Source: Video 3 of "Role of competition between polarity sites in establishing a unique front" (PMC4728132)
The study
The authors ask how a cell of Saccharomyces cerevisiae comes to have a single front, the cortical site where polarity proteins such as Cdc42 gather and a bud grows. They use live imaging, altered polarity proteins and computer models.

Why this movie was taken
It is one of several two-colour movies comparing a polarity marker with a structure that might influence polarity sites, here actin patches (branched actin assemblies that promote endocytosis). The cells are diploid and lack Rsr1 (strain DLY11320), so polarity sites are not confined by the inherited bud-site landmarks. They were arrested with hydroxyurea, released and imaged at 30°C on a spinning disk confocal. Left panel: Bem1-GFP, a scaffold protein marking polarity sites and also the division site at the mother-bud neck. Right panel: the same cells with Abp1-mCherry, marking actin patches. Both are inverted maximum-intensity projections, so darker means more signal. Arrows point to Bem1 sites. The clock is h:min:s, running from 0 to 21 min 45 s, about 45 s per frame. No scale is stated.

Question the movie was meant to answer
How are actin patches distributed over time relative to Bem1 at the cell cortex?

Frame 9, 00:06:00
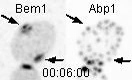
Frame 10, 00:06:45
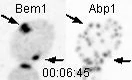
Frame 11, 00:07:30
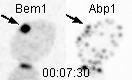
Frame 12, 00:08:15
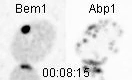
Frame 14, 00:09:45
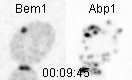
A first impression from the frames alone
Competition between fronts finishes before endocytosis focuses on the winner. Two Bem1 sites of similar strength are present at 6:00. The distal one roughly doubles by 6:45 and the neck-side one is gone by 7:30, while Abp1 at the winner stays near the cell average until a clear gathering at 8:15. Positive feedback with competition for a shared cytoplasmic pool is known to be able to resolve sites. My inference is that resolution here needed no concentrated patches at the winner. The weak point is the loser, where Abp1 rises modestly at 6:45 close to the busy neck, so local endocytic help in removing it is not excluded.

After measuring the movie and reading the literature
One bud site wins before actin patches gather
In one filmed yeast cell, one of two rival growth sites vanished before actin patches built up strongly at the other, as the source paper already reports, although patches had briefly doubled at the losing site just beforehand.

What is not tested comes first: nothing here removes actin patches, sampling is every 45 s, and one cell with one two-site event was measured. Whether patches are needed to choose a single front cannot be decided from this movie.

A budding yeast cell may start two polarity sites and must abandon one. In this cell the two Bem1 sites at 6:00 have similar peaks and integrated signals of 7744 and 5712. At 6:45 the distal site has at least 1.9 times its earlier signal, while the neck-side site is level and tighter. At 7:30 the neck-side site is gone.

The winner's Abp1 is ordinary at 6:00 and 6:45, at 1.2-1.3 times the cell mean. The first reader dated its gathering to 8:15; it is already 2.3 times the mean at 7:30 and above all other discs in that frame, so the onset falls within the interval in which the loser disappears. Against a clean onset, that cortex had reached 1.6 times the mean twice before any Bem1 site formed.

The loser's rise is larger than 'modest'. At 6:45 it has 2.2 times the cell mean, above all cortex equally far from the neck in that frame and more than the winner. In the eight earlier frames, 0-0.7% of neck-matched discs are this dense, depending on disc size, and such a disc occurs somewhere in 0-2 of 8 frames. It is about two patches, so chance remains open.

The best account is competition for shared polarity proteins, with patches following Bem1 at a lag similar to the time competition takes. The order seen argues against strong patch concentration at the winner selecting it, but two processes of similar length would give the same order without any causal link. Videos 1, 2 and 4 also show two-site Bem1 states resolving but carry no Abp1. In Video 2 the vesicle marker Sec4 reaches both sites, so some recruitment to losers is plausible.

The source paper already makes the main claim in its text and in the title of Video 3. The insets of Figure 2E, left, match this cell. Its plotted loser Abp1 rises to about 1.9, with the shape I measured, and a second cell reaches about 2.0, although the text says neither site accumulated patches. In the second cell the peak comes when Bem1 is already zero, which speaks against patches driving removal.

Verdict: a real sequence, already reported. The residue is a brief rise at the loser, plotted but not discussed in the passages read, best explained by local recruitment or chance.

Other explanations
(1) Patches help remove the loser, about 8%. For: loser Abp1 2.2x at 6:45 above all matched controls; Figure 2E loser traces reach about 1.9 and 2.0 in 2 of 2 plotted cells, one of them this cell. Against: about two patches; in the other cell the peak is at the time point when Bem1 is already zero; the winner later carries 3-4x without being removed.
(2) Bem1 sites, winner or loser, recruit patches after a short local lag, about 50% as the account of the loser's rise. For: both sites rise after Bem1; Sec4 reaches both sites in Video 2, and Sec4 is reported to promote patch assembly. Against: the loser rose a frame before the winner despite less Bem1; chance not excluded. Compatible with the main explanation.
(3) Chance patch traffic by a busy neck, about 40% for the loser's rise. For: neck-matched discs this dense occur somewhere in 0-2 of 8 earlier frames depending on radius. Against: only 0-0.7% of such positions reach it; the second plotted cell also rises.
(4) Artefact, under 3%. Clipping cannot erase the loser; panel shifts do not remove either Abp1 result.

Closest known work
Nearest: PMC4728132, the source (opened): same claim, strain and cell. Left over: only the undiscussed loser rise, which its own Figure 2E plots, and the winner's onset by 7:30.
PMC4985162 (passages read): Sec4 promotes actin patch assembly; same link from exocytosis to patches, no two-site competition in the passages read.
PMC8116050 (passages read): competition against coexistence of polarity sites; no Abp1 timing in the passages returned.
PMC2440520 (abstract only): first polarity steps without actin cables on leaving quiescence. PMC5916526 (abstract only): theory of competition.
PMC3575534 (endocytic corralling) and PMC3052744 (vesicle-traffic model): known from a citation; not available.

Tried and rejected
Neck spill-over as the cause of the loser's Abp1: not supported by matched controls. Panel misregistration: not supported. Gradual decline of the loser before loss: not seen at 45 s. Transfer of Bem1 from loser to winner between 6:45 and 7:30: not testable, both are clipped at 6:45. Neck Bem1 as a third competitor: it drifts down (7221 at 6:45, 6008 at 8:15, back to 6012 at 9:45 after 4845; partly clipped), no clear relation. Literature: all 10 searches used; no other paper on Abp1 at losing sites came up. One guessed id, PMC3388131, was unavailable.
Correction to my first version: its 'pre-polarity' null included the 6:00 frame; a check repeats it on frames 1-8 with little change, and adds radius dependence.

